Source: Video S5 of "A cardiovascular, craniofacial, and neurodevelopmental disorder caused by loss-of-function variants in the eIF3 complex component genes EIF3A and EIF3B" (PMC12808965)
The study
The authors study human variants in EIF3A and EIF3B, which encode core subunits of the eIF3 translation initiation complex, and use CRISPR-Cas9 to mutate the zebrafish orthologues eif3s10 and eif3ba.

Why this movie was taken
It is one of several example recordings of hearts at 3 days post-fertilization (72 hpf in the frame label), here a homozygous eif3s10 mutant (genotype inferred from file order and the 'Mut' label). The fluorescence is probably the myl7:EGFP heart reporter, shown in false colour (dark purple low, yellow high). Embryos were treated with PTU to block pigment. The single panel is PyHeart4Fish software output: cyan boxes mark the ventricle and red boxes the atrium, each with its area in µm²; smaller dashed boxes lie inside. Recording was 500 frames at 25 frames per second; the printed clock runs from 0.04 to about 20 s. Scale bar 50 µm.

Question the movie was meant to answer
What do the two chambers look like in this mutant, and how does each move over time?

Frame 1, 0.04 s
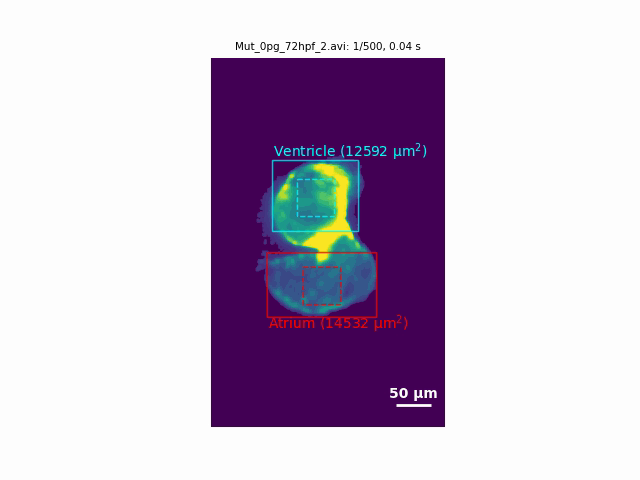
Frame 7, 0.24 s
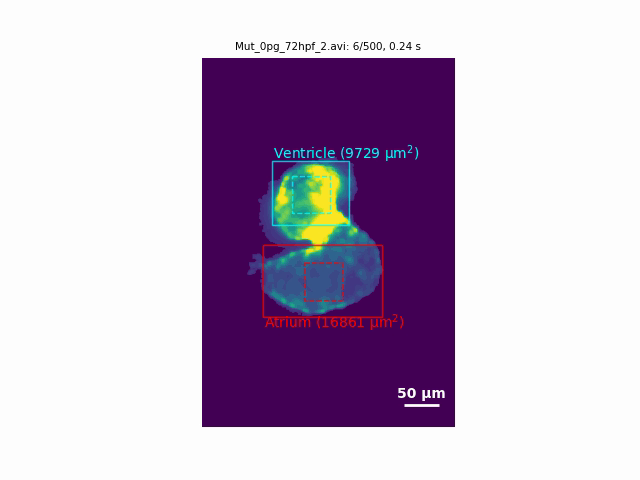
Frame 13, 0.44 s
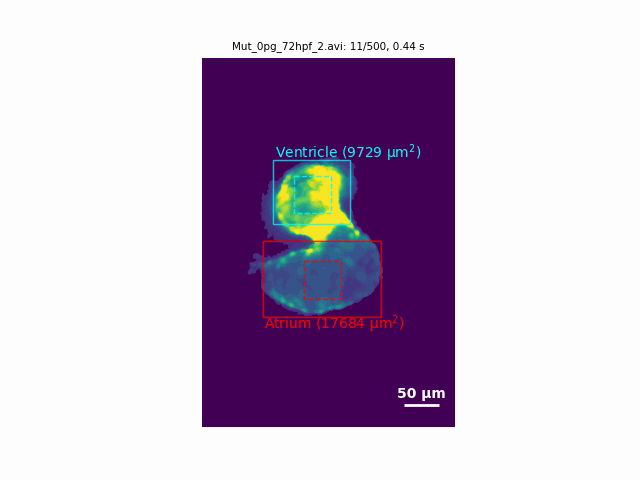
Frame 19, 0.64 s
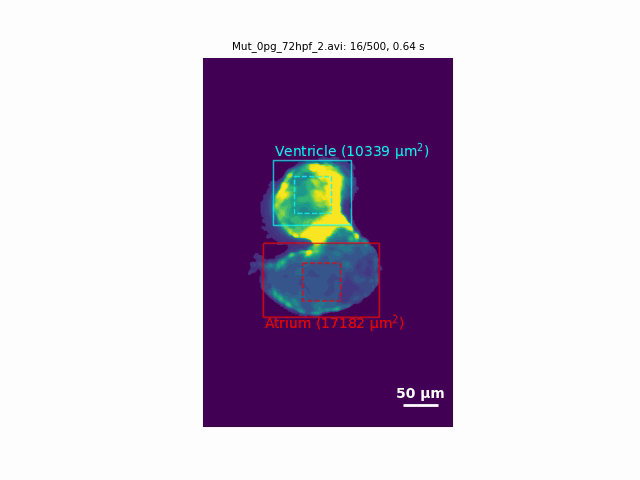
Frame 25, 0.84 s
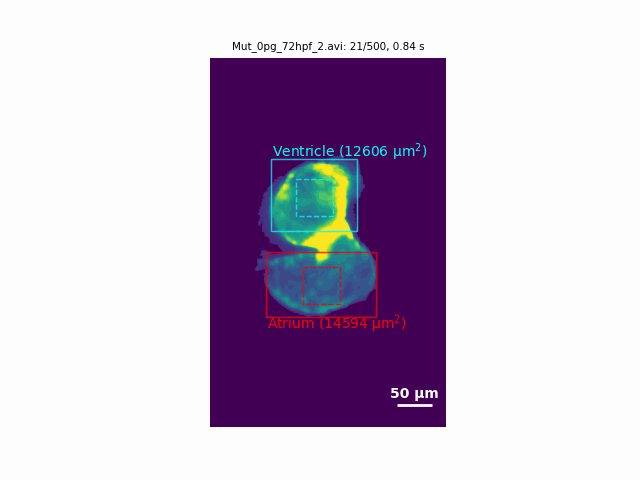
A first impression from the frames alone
The chambers trade area almost one for one, with only a small beat-linked dip in their sum. Seen in frames: in the sampled frames the sum of ventricular and atrial box areas stays between about 26,000 and 27,800 µm², although each chamber alone swings by roughly a quarter. The sum is high in late diastole or at atrial fold onset (about 27,700 at 0.60, 2.32 and 4.0 s). It is low in early ventricular shortening (about 26,050 at 7.44 and 11.4 s). Inference: the small dip may be the only box-level trace of net ejection, while most of the change is reciprocal. That could be a constant-outline pump in which the canal moves like a piston between the chambers, or blood sloshing back through an incompetent canal. A heart that moves well but exports little would be an important phenotype. Caveats: box areas are not volumes, and the folded notch inflates the atrial box at some high points.

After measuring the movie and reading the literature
Chambers swap area, but healthy hearts do too
In this one mutant fish heart the upper and lower chamber boxes shrink and grow in near-exchange, but two of two healthy sibling hearts do the same with larger strokes once obvious software box failures are removed, so the pattern looks like ordinary alternating pumping and does not show whether blood is exported.

What cannot be tested comes first. These movies show no red cells inside the heart and no volumes, so output and backflow are untested. A whole-heart silhouette test was inconclusive: the beat-linked swing is 490 to 2,100 µm² depending on how the changing display zoom is corrected.

The observation is real in the one movie named. Printed areas are those of the drawn boxes. Over the first 60 source frames the ventricular box swings 30% and the atrial box 23%, while their sum ranges over 6.5% of its mean. They mirror each other with r=-0.93 and slope -0.89, and this holds through the movie (r -0.94 to -0.95 in three parts). The sum dips by about 1,000 µm² as the ventricle shortens.

The mutant-specific interpretation does not survive the controls. Two of two wild-type siblings are as reciprocal: r=-0.96 and -0.98, with sum variation relative to the ventricle of 0.34 and 0.26 against 0.37. Both intervals overlap the mutant's. Their ventricular swings are larger, 42-48%. This comparison requires removing 18 of 120 wild-type frames in which the atrial box collapses; with them left in, the wild-type sums vary by 47-58%. The collapses are box failures visible in the label images, so I keep the conclusion at lower confidence. None of two other eif3s10 mutants is reciprocal (r=+0.14, +0.53), even at matched sampling or without the ventricular-box jumps. The pattern therefore follows neither the genotype nor weak pumping.

Alternation is expected of two chambers in series. If veins refill the atrium while the ventricle ejects, the sum stays near constant even when all blood moves forward, so constancy cannot separate export from sloshing (inference). Mirror-image chamber areas are called the expected pattern in zebrafish embryos, total heart volume varies about 6% in resting people, and reversing canal flow is normal on days 2-3.

Box geometry shapes the numbers. Boxes omit the canal and lower ventricle, and the atrial box stays large while a fold opens beside it. The tool's authors warn about malformed hearts.

Against this reading, the mutant's absolute sum swing is the smallest of the three reciprocal hearts. The overlapping slopes give that little weight.

The paper shows separate chamber traces (Figure 4E), weak irregular beating and failed circulation, and no sum in what I read. The sound summary is one mutant heart with a smaller stroke and ordinary alternation.

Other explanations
1. Mutant-specific constant-outline piston or sloshing pump with little export: about 5%. For: smallest absolute sum swing of the three reciprocal hearts; the paper reports failed circulation in eif3s10 mutants. Against: 2 of 2 wild types also reciprocate, 0 of 2 other eif3s10 mutants do; no intracardiac flow is visible; the outline is not shown to be constant.
2. Mainly a box or thresholding artefact: about 15% as the whole cause, and a certain contributor. For: wild-type atrial boxes collapse to about 3,800-7,300 µm²; in Mut_7 the ventricular box jumps 13,841 to 18,190 within three frames; in the main movie the notch keeps the atrial box large at file frame 22 while the ventricle already grows. Against: the chambers visibly alternate in the frames.
Not competing causes, but untested: whether the dip of about 1,000 µm² measures net ejection (it is close to notch inflation and a few pixels of box edge), and whether there is backflow through the canal (normal to some degree at this age).

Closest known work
Nearest: PMC6826023 (opened, passages): chamber areas in embryonic zebrafish show 'the expected mirror-image contraction and relaxation patterns of the atrium and ventricle'. Same phenomenon; differs in light-sheet segmentation and no eIF3 mutant, and the passages read do not sum the chambers. What is left as new is only that one eif3s10 mutant also does this.
PMC10126419 (opened, passages): the pyHeart4Fish tool; thresholds separate chambers from the canal, and an underdeveloped canal or malformed heart may give erroneous data. Explains the box problems.
PMC2773122 (opened, passages): reversing flow at the canal is pronounced in normal zebrafish on days 2-3. Same idea as sloshing, but from blood-cell imaging.
PMC4015552 (opened, passages): total heart volume varies 5.9% at rest in healthy people. Similar near-constant total; differs in species and measures true volume.
A search for eIF3 zebrafish heart function returned no closer paper.

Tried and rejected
Automatic box detection: the ventricular box was unreliable (printed/pixel ratio 1.77-2.40), so labels were read by eye; misreadings of single digits are possible. Silhouettes split at a fixed row: lowest threshold includes static haze, higher ones follow brightness, wild-type atria drop out at threshold 30, and the split is confounded by canal motion. At thresholds 8 and 30 these gave no reciprocity in the main movie (r -0.15, -0.13) and a total that varied as much as the ventricle (ratio 1.01, 1.02), against both the constant-outline idea and true-area exchange; I do not rely on them because display zoom changes with the beat (about 5% from panel width 234 to 253) and the scale-bar correction gave a smaller change. Frame differencing of blood movies compared mmc4 (0.018) with a folder of unestablished identity (0.047); not used.

